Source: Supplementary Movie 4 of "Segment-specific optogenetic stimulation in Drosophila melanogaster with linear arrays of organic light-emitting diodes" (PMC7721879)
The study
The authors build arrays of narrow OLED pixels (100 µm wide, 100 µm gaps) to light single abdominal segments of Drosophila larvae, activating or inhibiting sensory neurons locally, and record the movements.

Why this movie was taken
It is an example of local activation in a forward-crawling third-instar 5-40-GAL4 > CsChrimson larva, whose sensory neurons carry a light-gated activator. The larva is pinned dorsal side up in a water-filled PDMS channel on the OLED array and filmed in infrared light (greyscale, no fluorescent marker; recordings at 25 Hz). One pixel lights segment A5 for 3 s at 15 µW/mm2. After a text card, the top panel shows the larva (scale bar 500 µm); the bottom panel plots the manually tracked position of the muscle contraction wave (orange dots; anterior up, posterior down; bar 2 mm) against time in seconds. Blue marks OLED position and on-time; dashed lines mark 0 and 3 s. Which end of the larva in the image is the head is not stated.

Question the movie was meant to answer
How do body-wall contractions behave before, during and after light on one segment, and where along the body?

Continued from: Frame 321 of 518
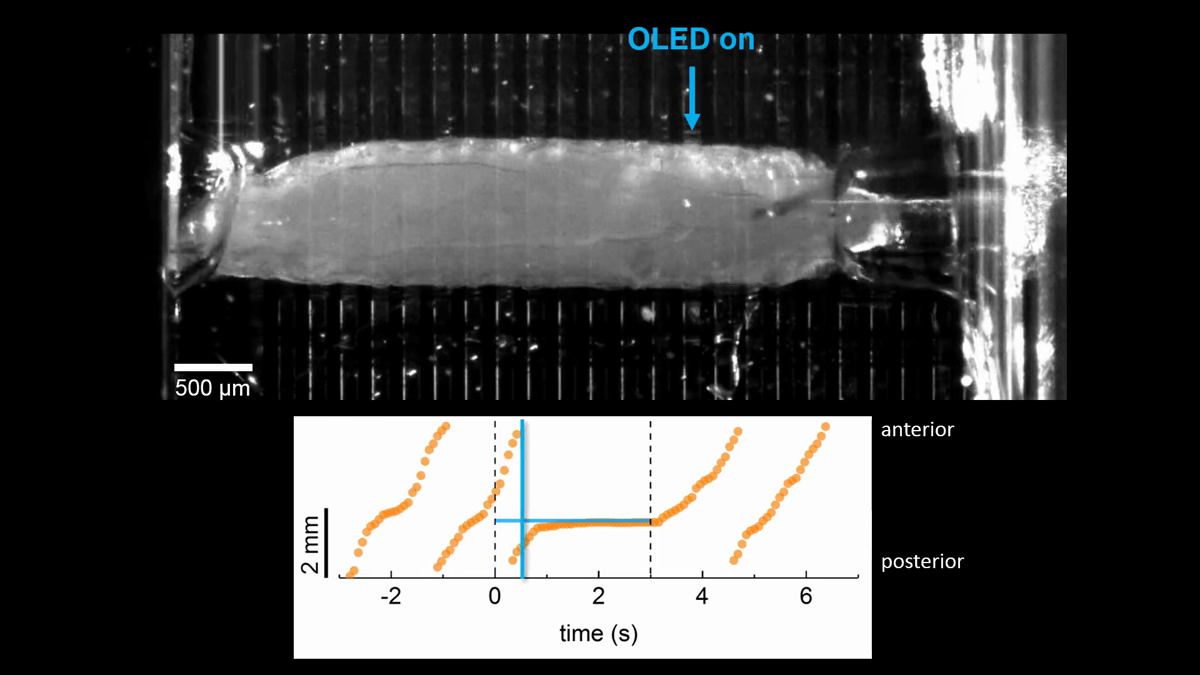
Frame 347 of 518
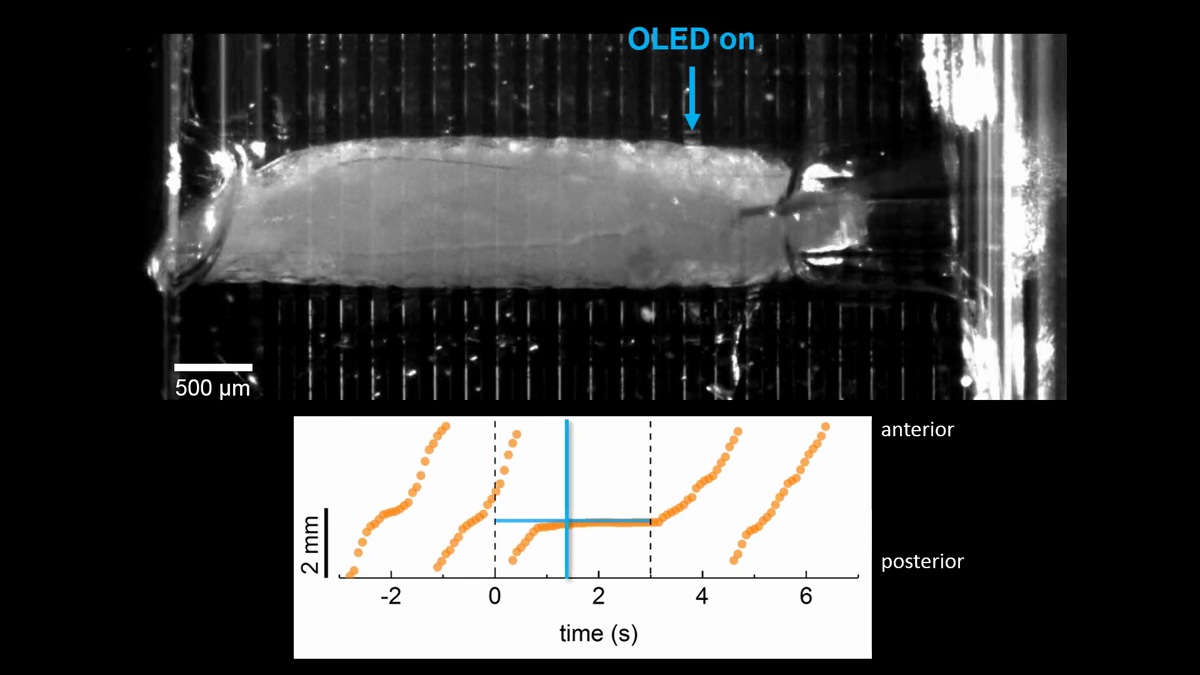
The third contraction wave stalls just behind A5, the first to arrive while that segment's sensory neurons are driven. The tracked wave covers about 0.5 mm until roughly 0.85 s, then creeps only about 0.1 mm more by 1.4 s. That is about 0.2 mm/s, against about 1 mm/s in the normal mid-body delay, so light deepens a delay already present into a near-stop. Fine folds along the body margin advance to about A5 and slow there too, so the near-stop shows in the tissue as well as in the trace.

The tail does not refill as it did about half a second into the baseline waves. Its tissue instead draws another 0.3 mm forward, mostly by about 1.1 s, and stays there, so the posterior segments probably remain contracted. Two causes would fit. The driven neurons may inhibit recruitment of the next segment centrally, or they may hold A5 and its neighbours in contraction; in another larva of this genotype, light on the whole body produces full-body contraction. The trace cannot tell these apart.

The head tip re-extends by roughly 0.1–0.2 mm around 1 s and holds. The shortened tail may keep pushing contents forward now that the second wave's anterior contraction has ended, or the head may extend actively.

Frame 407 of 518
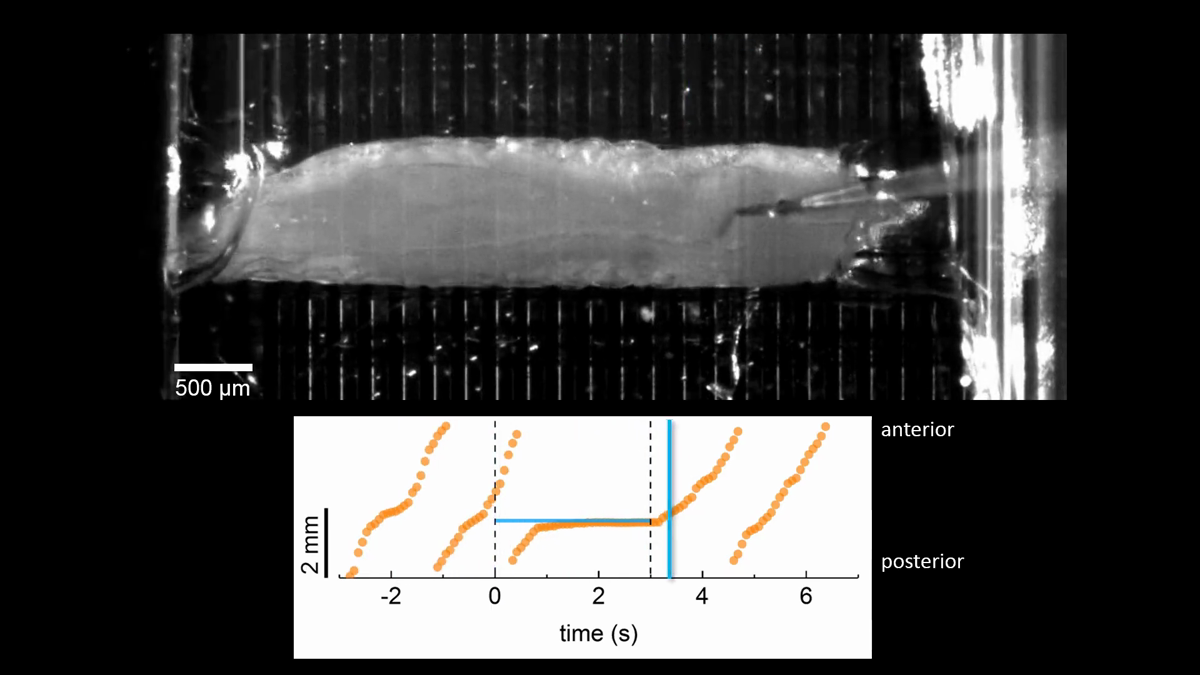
The contraction wave stays arrested just behind A5 for the rest of the light, then resumes about 0.15 s after it ends. Its tracked position is nearly flat from 1.4 to 3.1 s, then advances roughly 0.3 mm by 3.4 s, close to the normal mid-body speed, and folds along the body margin hold and move on with it. The wave restarts where it stopped, without a new one from the tail, so its place was held. Silencing motor neurons at a wave's front likewise halts it until release, after which it can resume from the same place (PMC3247229). Here the lit neurons probably inhibit recruitment of the next segment or hold A5 contracted; the short lag would fit channel closure and decay of that drive.

The posterior segments stay largely shortened throughout, but not locked. Of roughly 0.8 mm of tail shortening, about 0.2 mm is given back by 1.8 s and regained by 2.7 s, mostly just behind A5, before lengthening starts shortly before light-off. The neck tends to move the opposite way, drifting back as the tail re-shortens and forward near 2.8 s as that ends. Simple forward shift of body contents does not predict this; fluctuating motor drive, perhaps repeated attempts to pass the block, seems likelier. After light-off the tail refills further and the head withdraws about 0.1 mm, as in baseline cycles.

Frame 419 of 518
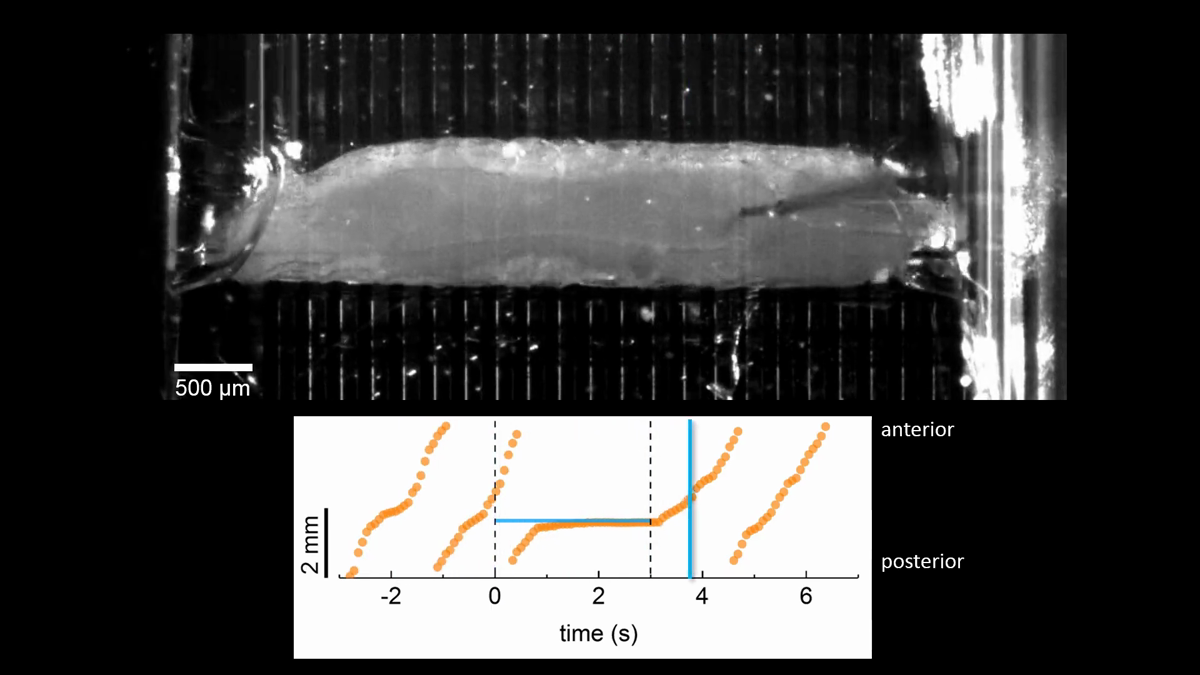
The released contraction now clears A5 and recruits the segments ahead, while the posterior segments relax and refill. By about 3.8 s the tracked wave has gained roughly 0.5 mm and lies some 0.7 mm ahead of the lit level. It needed about 0.65 s from release to get there, much as the first unlit wave did over the same stretch (about 0.6 s), though the second took only about 0.35 s. The slow exit therefore lies within this animal's own variation; fading drive from A5 could add to it, but is not needed to explain it.

The tail lengthens by nearly 0.4 mm toward its pin, with a final quick step in the last 0.1 s, and its folded body wall smooths. The head withdraws by about 0.15 mm, mostly during that same step, well before the tracked wave reaches it. As in baseline, tail relaxation probably lets contents and tension shift backward. Full refilling now, as the wave moves on, shows that the posterior muscles quickly return to their usual sequence.

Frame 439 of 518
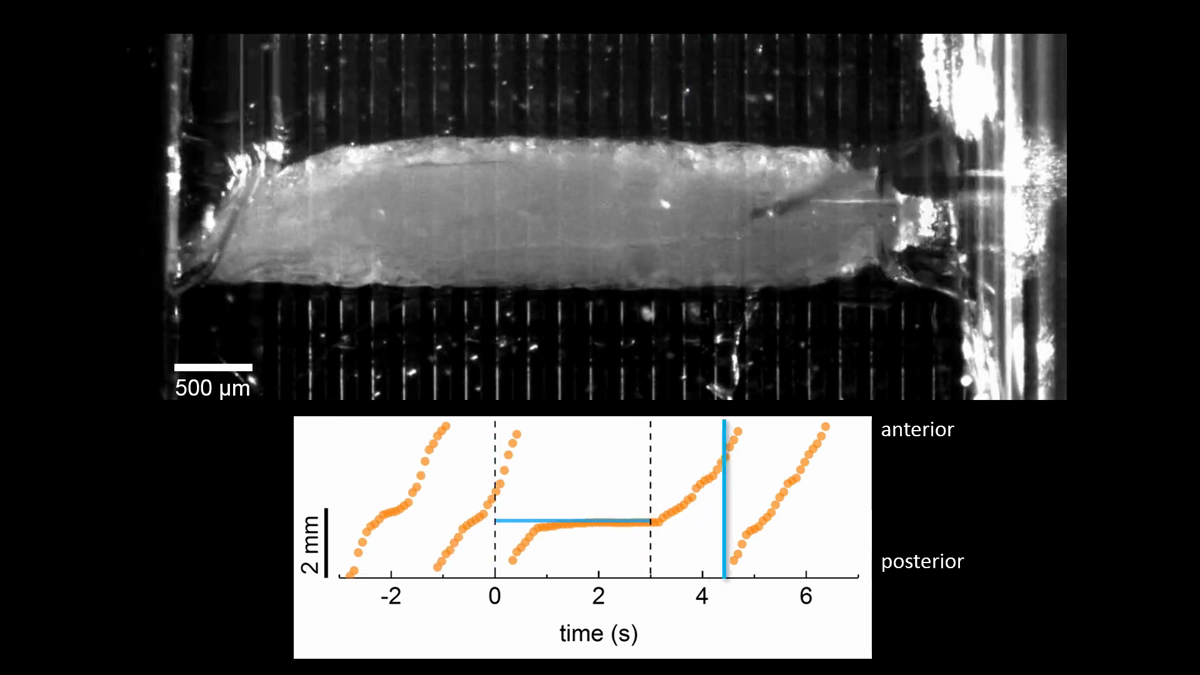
The released third wave now runs through the anterior segments at close to baseline speed. It gains about 1.2 mm on the trace by 4.4 s: it lingers briefly around 4.1 s, then runs at 2 to 3 mm/s, while body-wall folds shift toward the head as successive segments shorten. Recruitment beyond A5 was therefore intact, merely waiting for the wave to get through. The brief slowing could be residual inhibition or ordinary variation.

The tail starts the fourth cycle before this wave reaches the head. Its tissue holds nearly steady until about 4.3 s, then draws in by roughly 0.1 mm, ahead of the tracked start at 4.6 s. A similar overlap thus occurs without light, which weakens the idea that A5 stimulation hastened the third cycle.

The head pushes its restraint forward by about 0.2 mm, beginning before the tail's clear retraction and moving further than it. Fluid pushed from the tail therefore cannot explain the onset; as in the second cycle, anterior contraction or active head extension probably contributes.

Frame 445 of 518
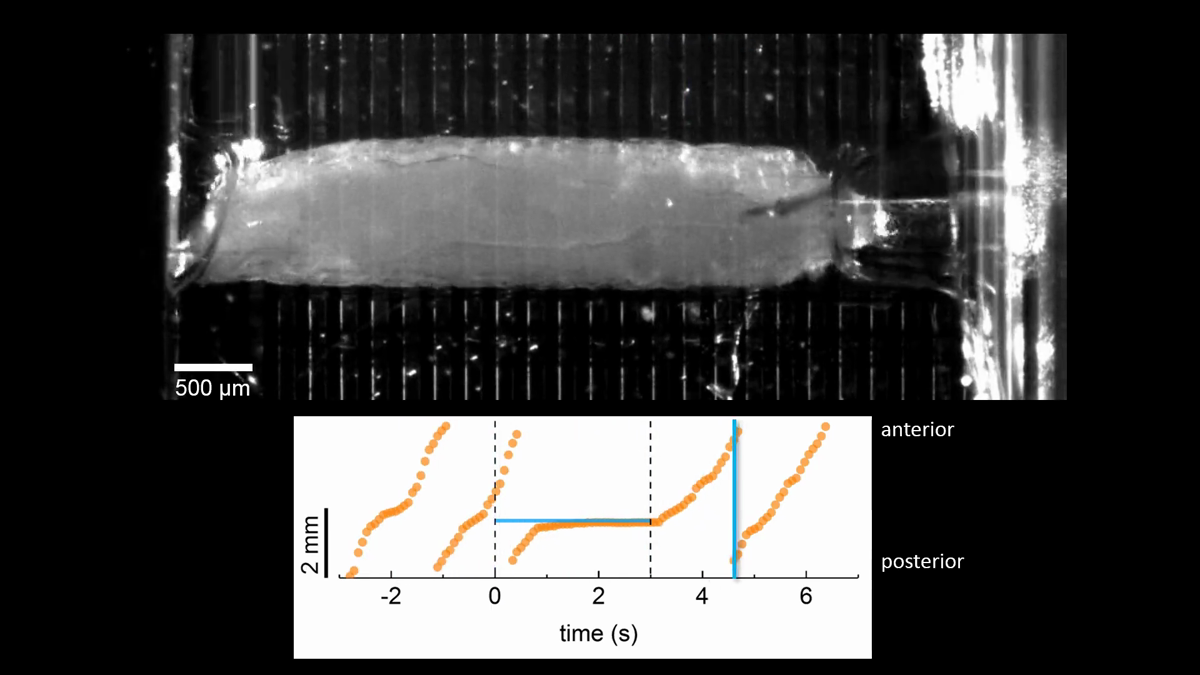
The fourth cycle is now fully under way at the tail, while the released third wave finishes at the head. Tail tissue draws another 0.3 mm or so from its pin between 4.4 and 4.6 s, and the terminal cuticle stretches out behind it. The tracked fourth wave begins at 4.6 s, as the third covers its last 0.6 mm or so at about 3 mm/s. The mid-body hardly shifts, so shortening is local to the posterior segments. Meanwhile the head pushes its restraint forward by only about 0.1 mm, and its tip does not yet protrude beyond the channel edge, although the tail has shortened strongly. Tail shortening alone therefore does not push the tip out; contraction of the most anterior segments may be holding it in.

This timing suggests how the rhythm is organised. Tail contraction again leads the previous wave's end by about 0.4 s, as under light, so A5 stimulation probably did not hasten the third cycle. No new tracked wave started during the three-second stall; the next waited for the held wave to approach the head. Initiation therefore seems tied to the previous wave's progress, not a fixed clock, although inhibition from A5 could also have suppressed it during the light.

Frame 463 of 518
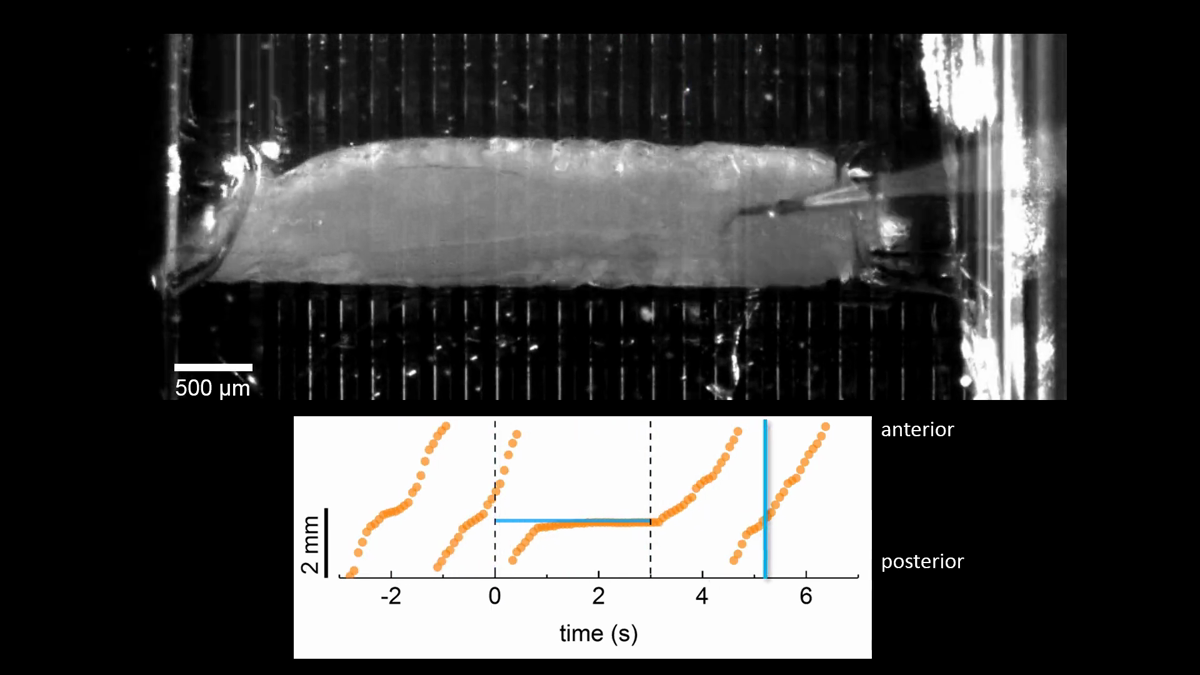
The fourth wave now crosses A5 without stopping, about 2.2 s after the light ended, so sensory drive from that segment leaves no lasting block. On the tracked trace it covers nearly 0.8 mm at about 3 mm/s, then slows to roughly 1.4 mm/s just behind A5 and keeps going. This resembles the unlit mid-body delay and shows that these segments can still recruit one another once the false signal is gone.

Tail tissue draws in another 0.3 mm or so by about 4.9 s, then relaxes back by a similar amount. The head tip pushes out by about 0.25 mm only at about 4.85 s, just after the third wave has finished there, holds while the tail starts to relax, then withdraws by roughly 0.1 mm during the tail's final step, again suggesting mechanical coupling.

The tip therefore stayed in while the third wave arrived and came out once that contraction had ended. This fits anterior contraction holding the tip back, the explanation I gave for its withdrawal early in the light, and gives no support to a sensory-evoked response there.

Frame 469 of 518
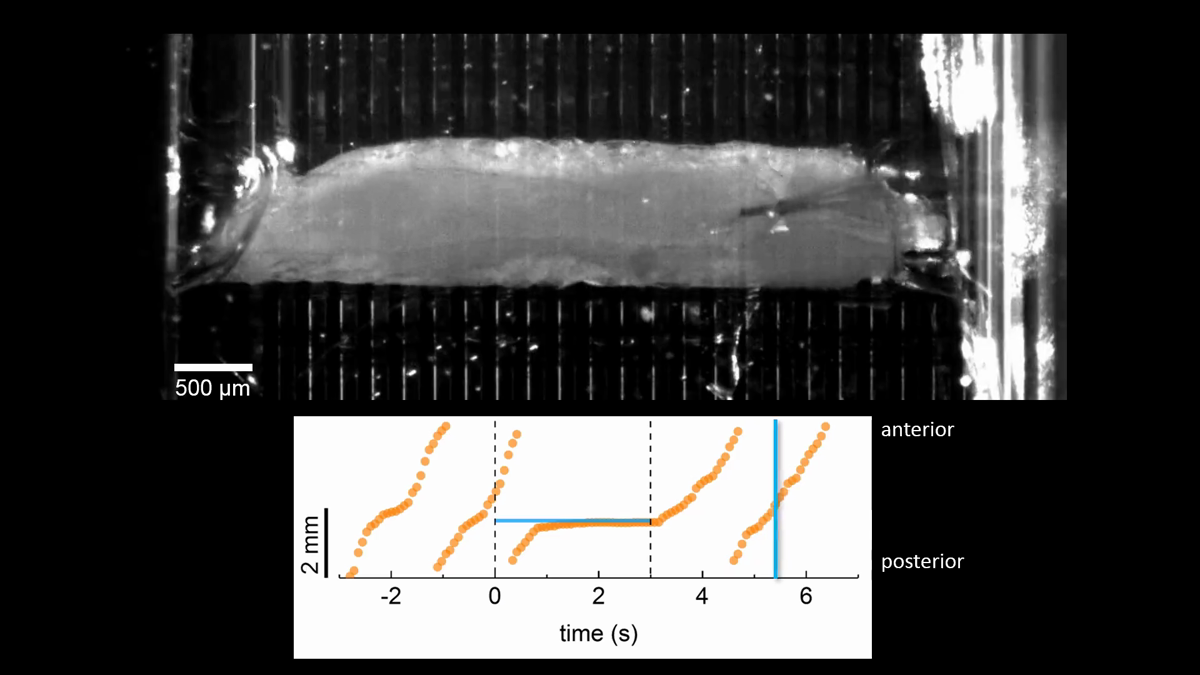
The fourth wave leaves A5 and recruits the segments just ahead of it, while the tail muscles complete their relaxation. The tracked contraction gains about 0.5 mm by 5.4 s, roughly 2.5 mm/s. Over the same stretch the second wave ran at a little over 2 mm/s, but the first, also unlit, managed only about 0.9 mm/s, and the released third about 1.1 mm/s. Passage just beyond A5 therefore varies more than twofold without light, so the third wave's slow exit need not be an after-effect of the sensory drive.

The tail tissue refills by about 0.2 mm toward its pin, slowly at first, then with a quick step at the end, as its folded wall smooths. The head draws back by about 0.1 mm over the same interval, while the wave is still far behind it. Paired withdrawal also followed the block's release, so mechanical linkage is the simplest reading. The abrupt tail step suggests elastic recoil, or tissue slipping at the pin, added to graded muscle relaxation.

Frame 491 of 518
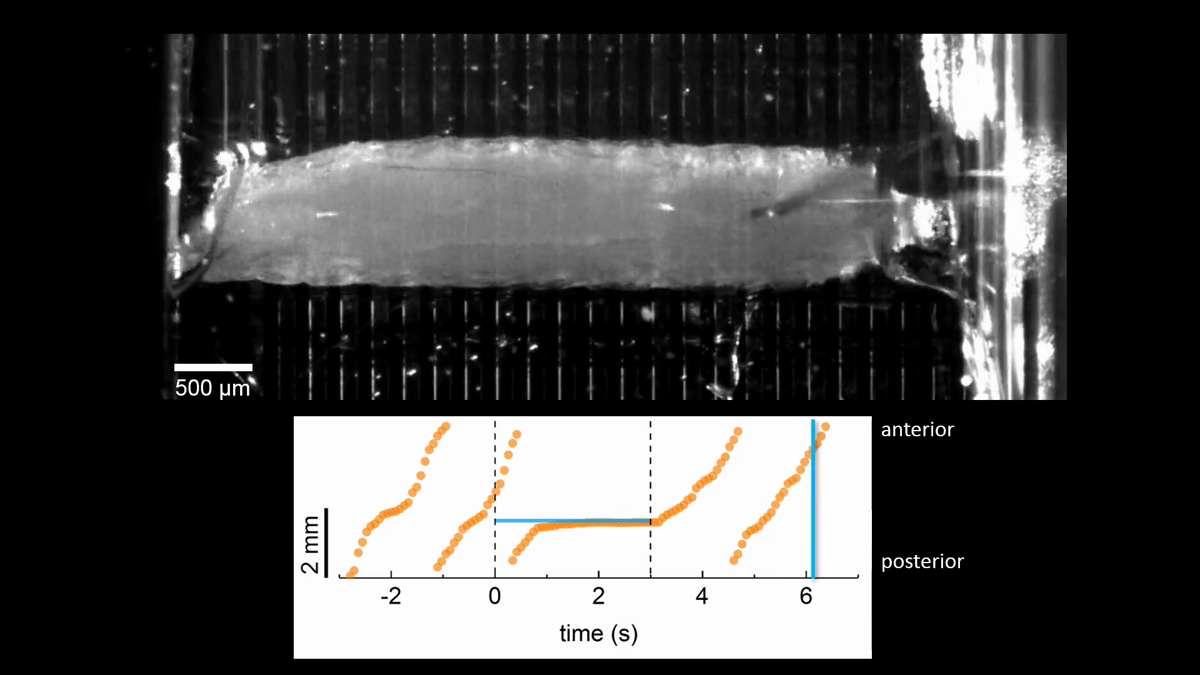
The fourth wave runs on through the anterior segments while the tail apparently starts a fifth cycle, so rhythm and propagation both look restored. The tracked contraction gains about 1.5 mm at roughly 2.1 mm/s, and folds pass toward the head and then smooth as those segments relax. It lingers briefly near 5.8 s, at about the level where the third wave lingered at 4.1 s. That match weakens residual inhibition as the cause there and favours a local property, although the two earlier waves did not clearly slow at that level.

The tail finishes refilling by about 5.8 s, then draws in by roughly 0.2 mm, mostly after 6.0 s, before the fourth wave reaches the head. No fifth wave is tracked, so this start rests on tail movement alone. It comes about 1.7 s after the fourth cycle's tail onset, matching the unlit interval.

The head first withdraws slightly, then pushes forward by about 0.3 mm, beginning at about 5.7 s, some 0.2 s before the tail moves and well before its main retraction. Anterior contraction or active extension therefore probably initiates this movement, as in the second and fourth cycles, with displaced fluid adding to it.

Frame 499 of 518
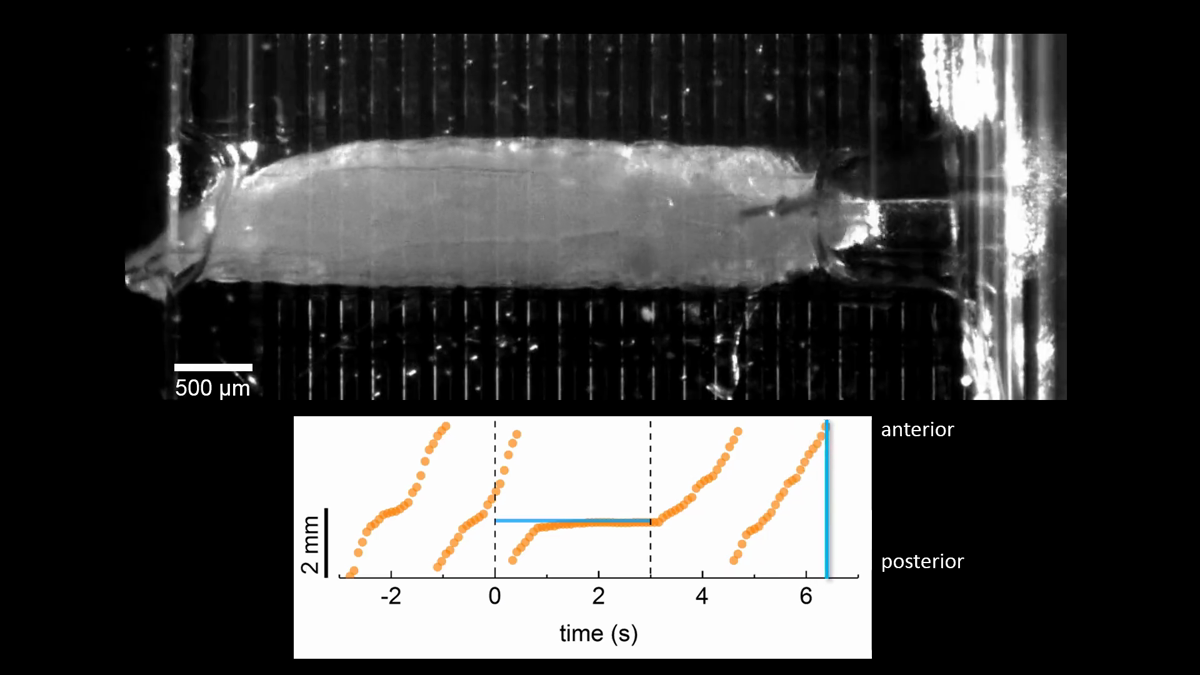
The fourth contraction wave finishes at the head while the tail shortens strongly, so the fifth cycle that I called only apparent is now well supported, although no fifth wave is tracked. The wave covers its last half-millimetre or so at about 2 mm/s and ends near 6.4 s. Its full run takes about 1.8 s, close to the 1.5–1.9 s of the two earlier waves that were not stopped, against over 4 s for the stalled one. The sensory drive at A5 therefore delayed one passage without slowing this later wave.

Tail tissue draws in by about 0.3 mm at a fairly steady pace, stretching the clear terminal cuticle from its pin. The head advances about 0.3 mm, mostly in a quick early step, and then nearly holds. Steady tail shortening alone would not give that step, so anterior muscles or sudden yielding at the restraint probably contribute. The head tip stays out as this wave arrives, as it did for the first wave but not for the second or third. Tip position at a wave's arrival thus varies with and without light, so the withdrawal under light cannot be assigned to the sensory drive.

